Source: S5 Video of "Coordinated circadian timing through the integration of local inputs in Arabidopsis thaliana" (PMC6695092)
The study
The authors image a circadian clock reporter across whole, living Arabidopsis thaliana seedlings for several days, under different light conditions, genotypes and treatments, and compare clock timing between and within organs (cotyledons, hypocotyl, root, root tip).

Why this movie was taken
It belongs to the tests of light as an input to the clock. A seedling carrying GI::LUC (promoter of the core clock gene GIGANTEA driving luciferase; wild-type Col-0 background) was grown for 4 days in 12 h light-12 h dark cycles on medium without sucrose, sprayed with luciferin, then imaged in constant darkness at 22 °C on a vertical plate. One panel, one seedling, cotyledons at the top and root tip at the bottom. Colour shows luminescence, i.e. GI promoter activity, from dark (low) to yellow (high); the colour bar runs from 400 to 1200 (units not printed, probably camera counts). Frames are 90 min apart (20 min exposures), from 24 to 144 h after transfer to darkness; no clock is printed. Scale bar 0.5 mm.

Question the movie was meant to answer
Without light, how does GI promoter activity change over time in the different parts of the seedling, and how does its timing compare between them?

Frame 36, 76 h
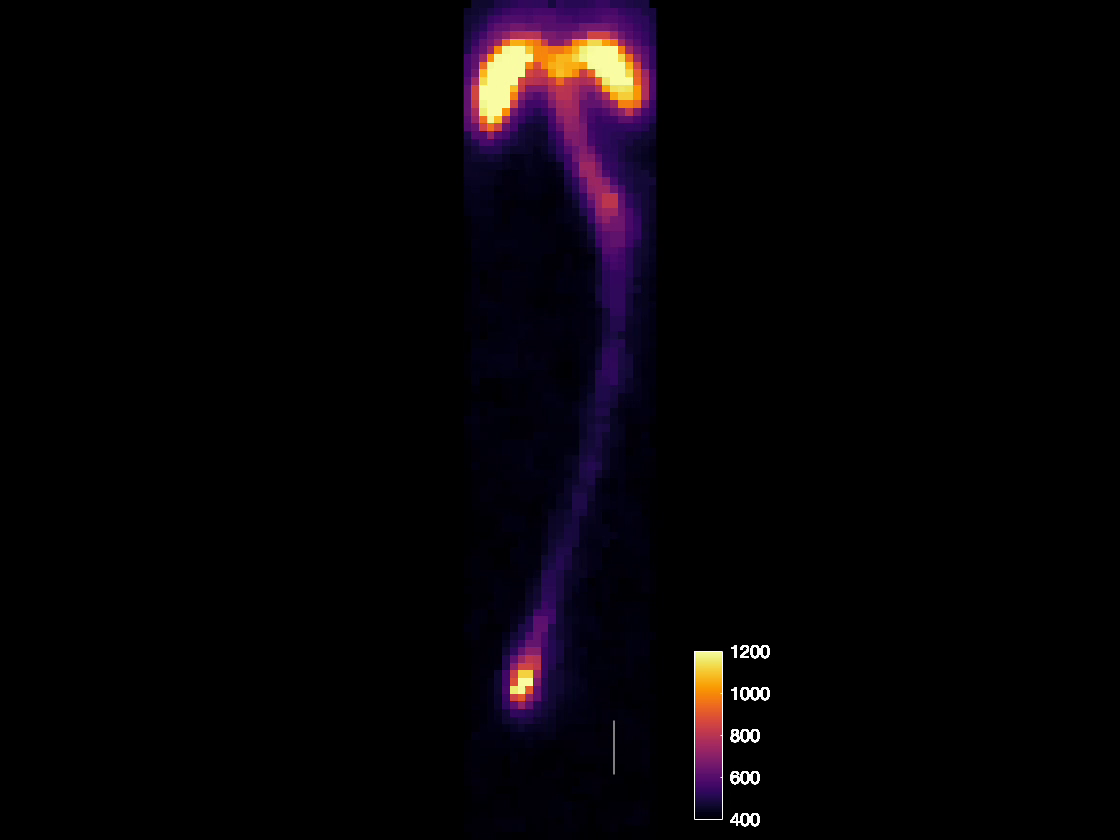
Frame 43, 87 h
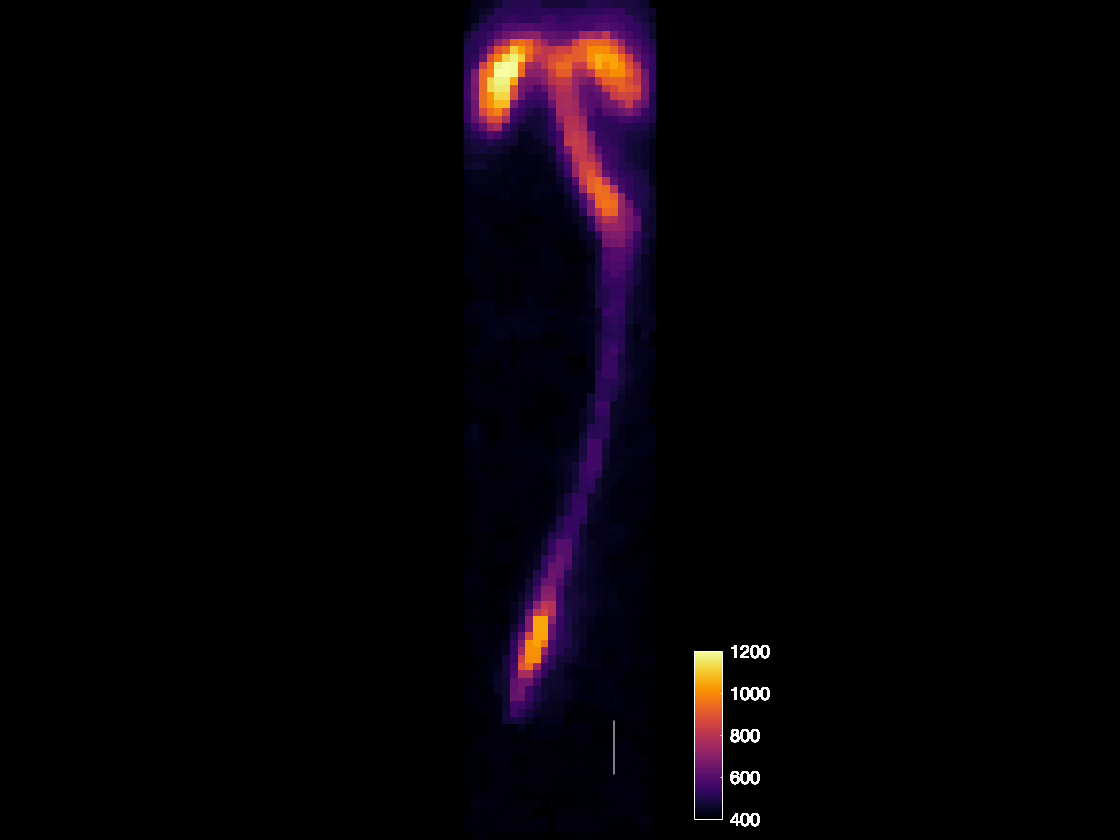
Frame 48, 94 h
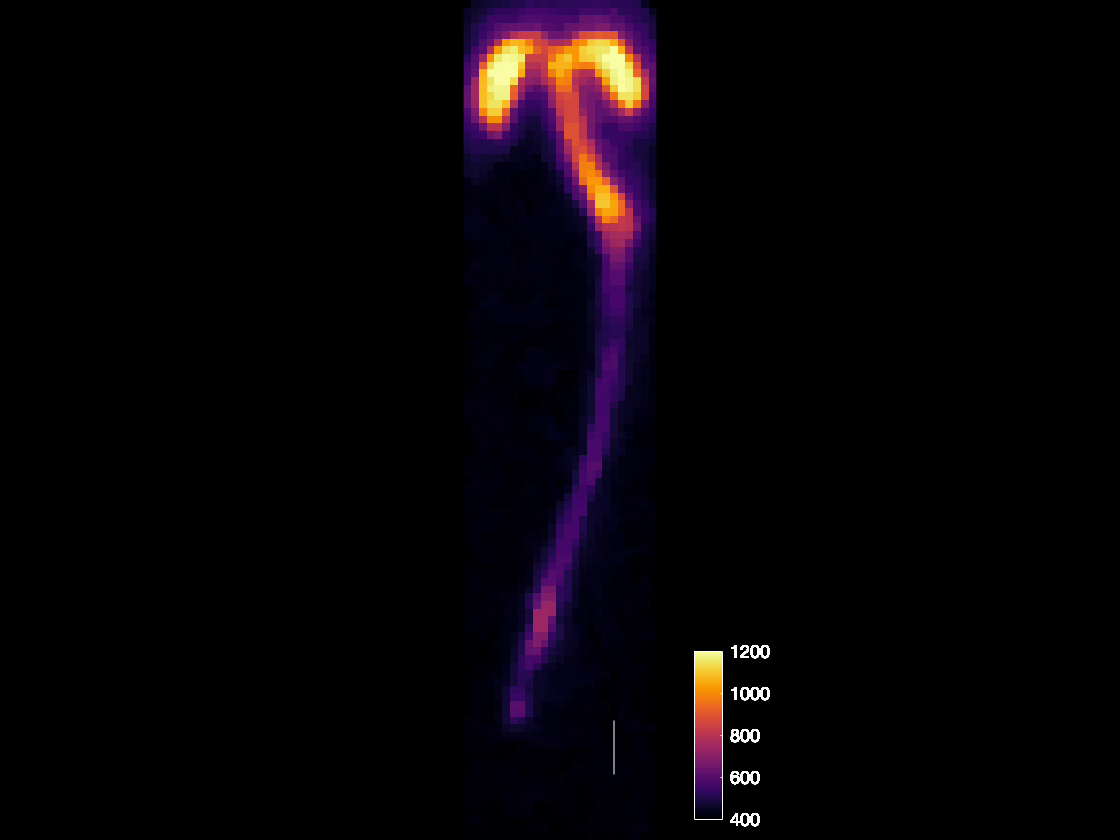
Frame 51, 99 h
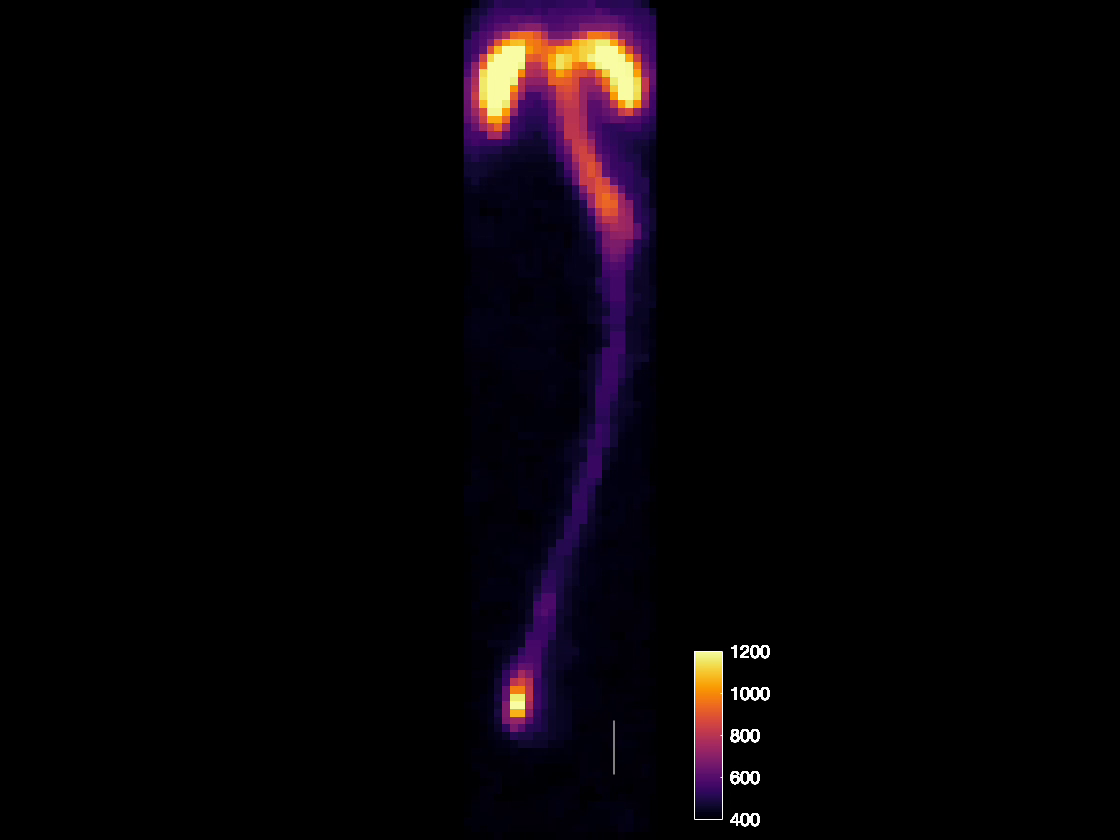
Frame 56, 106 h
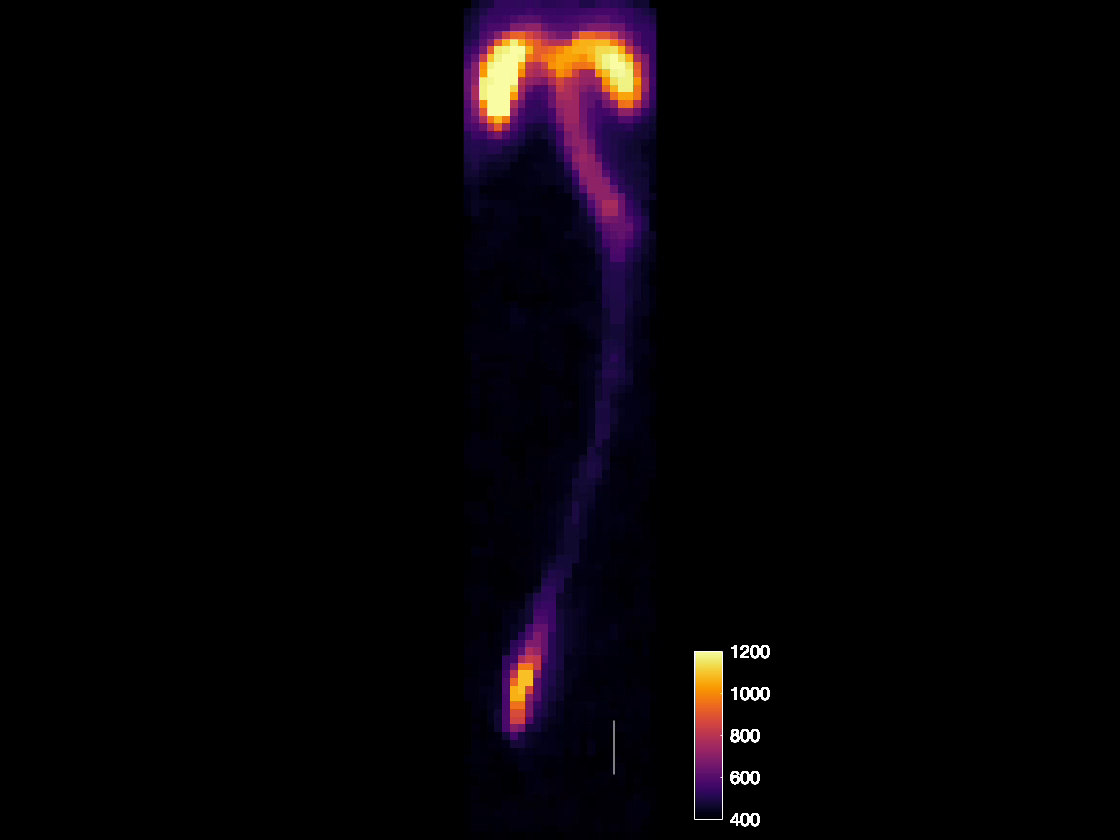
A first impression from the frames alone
Root tip and older root appear to wind up a steepening phase gradient without visibly losing a cycle. Seen: each tip activation can be followed as one zone moving into younger root. Tip crests near 33, 59, 79, 102 and 126 h (first two inferred from clipped midpoints) pair in order with upper and middle root peaks near 35, 63, 92 and 122 h. The lag grows from about 2 to 4, 13 and 20 h. At 96, 120 and 144 h a new distal activation coexists with the previous zone, separated by a dim gap. The fifth zone is still moving at 144 h while the older root is near a low. Inference: the faster tip keeps adding phase to a continuous gradient, so its lag over the axis approaches a whole tip cycle. A tissue with unequal periods must eventually resynchronise, drop a wave or pack waves more tightly, and this movie ends before that choice. Known: tip-to-shoot clock waves occur in Arabidopsis roots in constant light; the cumulative winding in starved darkness is what deserves a look.

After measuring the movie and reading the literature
Fast root-tip clock gains a cycle in darkness
In one seedling kept in the dark, the root tip's 23-hour clock steadily outruns the 29-hour clock of the older root, so each wave of clock-gene activity still reaches the older root but arrives later each time, until the tip is about one full cycle ahead; the source paper already plots this.

First, the limits. This is one seedling, the fifth tip wave never reaches the older root on film, and nothing here tests what would happen after 144 h.

Within those limits the observation holds. I turned the colours back into counts and plotted brightness along the root against time. The middle root peaks near 36, 63, 92 and 122 h, period 29 h. The tip, followed as it grows, peaks near 32, 56, 79, 102 and 125 h, period about 23 h. Four of five tip waves can be followed row by row into one older-root peak each, with lags of 4.2, 7.0, 13.0 and 19.8 h. Troughs, which display clipping cannot affect, give 5.2, 10.3 and 17.1 h. The tip's lead rises from 0.12 cycle at 36 h to 0.99 (range 0.91-1.08) at 138 h. No phase defect was found; the same test caught a synthetic slip 3 of 3 times. Two bright zones with a dim gap are plain near 96, 120 and 144 h.

The likely cause is drift between unequal clocks. Their periods predict about 0.9 cycle of gain; 0.82-0.90 was measured. Cause is inferred. Against the simplest version, the gain is slower at first (0.13, then about 0.21 cycle per day) and the mid-root period itself lengthens. My fit needs no coupling, but it ignores scatter between cells; the paper's uncoupled simulation with scatter loses its pattern (S10D), so coupling may well help keep the root smooth. Steepening is real up to about 132 h. The forecast that waves must be dropped, resynchronised or packed tighter is untested.

In the two other dark movies opened the lead also grows (2 of 2), but reaches only 0.49 and 0.41 cycle (full cycle 0 of 2). Both are excised roots partly on sucrose or mannitol. It is 0.32 in constant light and 0.02 in the phyb-9 movie. Population medians imply a final lag near 14.5 h, against 19.8 h here, so this seedling is probably on the high side.

The paper already has the result. Fig 6C plots it, including the 1:1 joining, the growing slant and the unfinished fifth wave, and the text reports the faster tip, larger phase shifts and longer upward wave in darkness. Gould 2018 (PMC5988422) had shown the fast tip and upward wave in constant light. What is left is a number for the lead in one seedling and a check that no wave slipped.

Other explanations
1. Display or optical artefact. FOR: tip crests are clipped, so early crest times are soft. AGAINST: troughs and unclipped rows give the same growing lag; halo from the tip cannot peak hours after its source. About 0.02.
2. Tip growth alone smearing a fixed pattern. FOR: the tip advances about 15 rows (1.1 mm) in 120 h. AGAINST: fixed rows have graded periods and the tip and mature traces differ by almost 6 h per cycle. About 0.03.
3. Local coupling also needed. Cannot be decided here. AGAINST need: my fit without coupling is as good (rms 0.90 h), and the paper's noise-free uncoupled simulation makes simple waves (S10C). FOR need: with realistic scatter of cell periods the uncoupled simulation scrambles within days (S10D), whereas this root stays smooth. My fit has no cell scatter, so it does not exclude coupling. This is compatible with the main explanation.
4. Period tied to tissue rather than distance from the tip: fits nearly as well (rms 0.90-0.93 h against 0.90 h); not separable.
5. Phase resetting at the tip (Fukuda 2012, known only as cited in PMC5988422). AGAINST: smooth accumulation, no defect. About 0.05.

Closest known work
Nearest: PMC6695092 (source; opened). Same wave, same condition, plotted in Fig 6C with population timing in 6A,B and S13. What is left: a number for the lead (about 0.9-1.1 cycle by 138 h) and a tested absence of slips, in one seedling.
PMC5988422 (opened in passages; Gould 2018): very fast root-tip rhythms and a wave up the root, explained by period differences plus coupling; no evidence of tip resetting. Differs: constant light, single-cell CCA1-YFP.
PMC8935279 (opened in passages; Greenwood 2022): network model reproducing the waves in constant light; the passages read do not treat winding in darkness.
PMC9516738 (opened in passages): review with the same explanation.
PMC11643631, PMC6769302, PMC6288972 (listings only, not opened): segmentation-clock frequency gradients giving kinematic waves in growing tissue; similar kinematics, different system.
Fukuda 2012: not found by search, not read.

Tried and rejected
Period lengthening at a fixed row as the tip moves away (row 85: 24.9 to 26.4 h) looked like maturation, but the mid root lengthens as much (28.1 to 29.6 h); dropped. Coupled, uncoupled, tip-linked and tissue-fixed fits could not be told apart. An apparent early saturation of pitch weakened when re-measured with narrower windows. Two tip-edge estimates were wrong (scale bar in a check, row cap) and were redone. The phase-defect test fired twice in S7 and twice in S4: three at the moving tip edge and one at low amplitude in S4 (by inspection of the kymograph); not counted as wave loss, but not independently excluded.

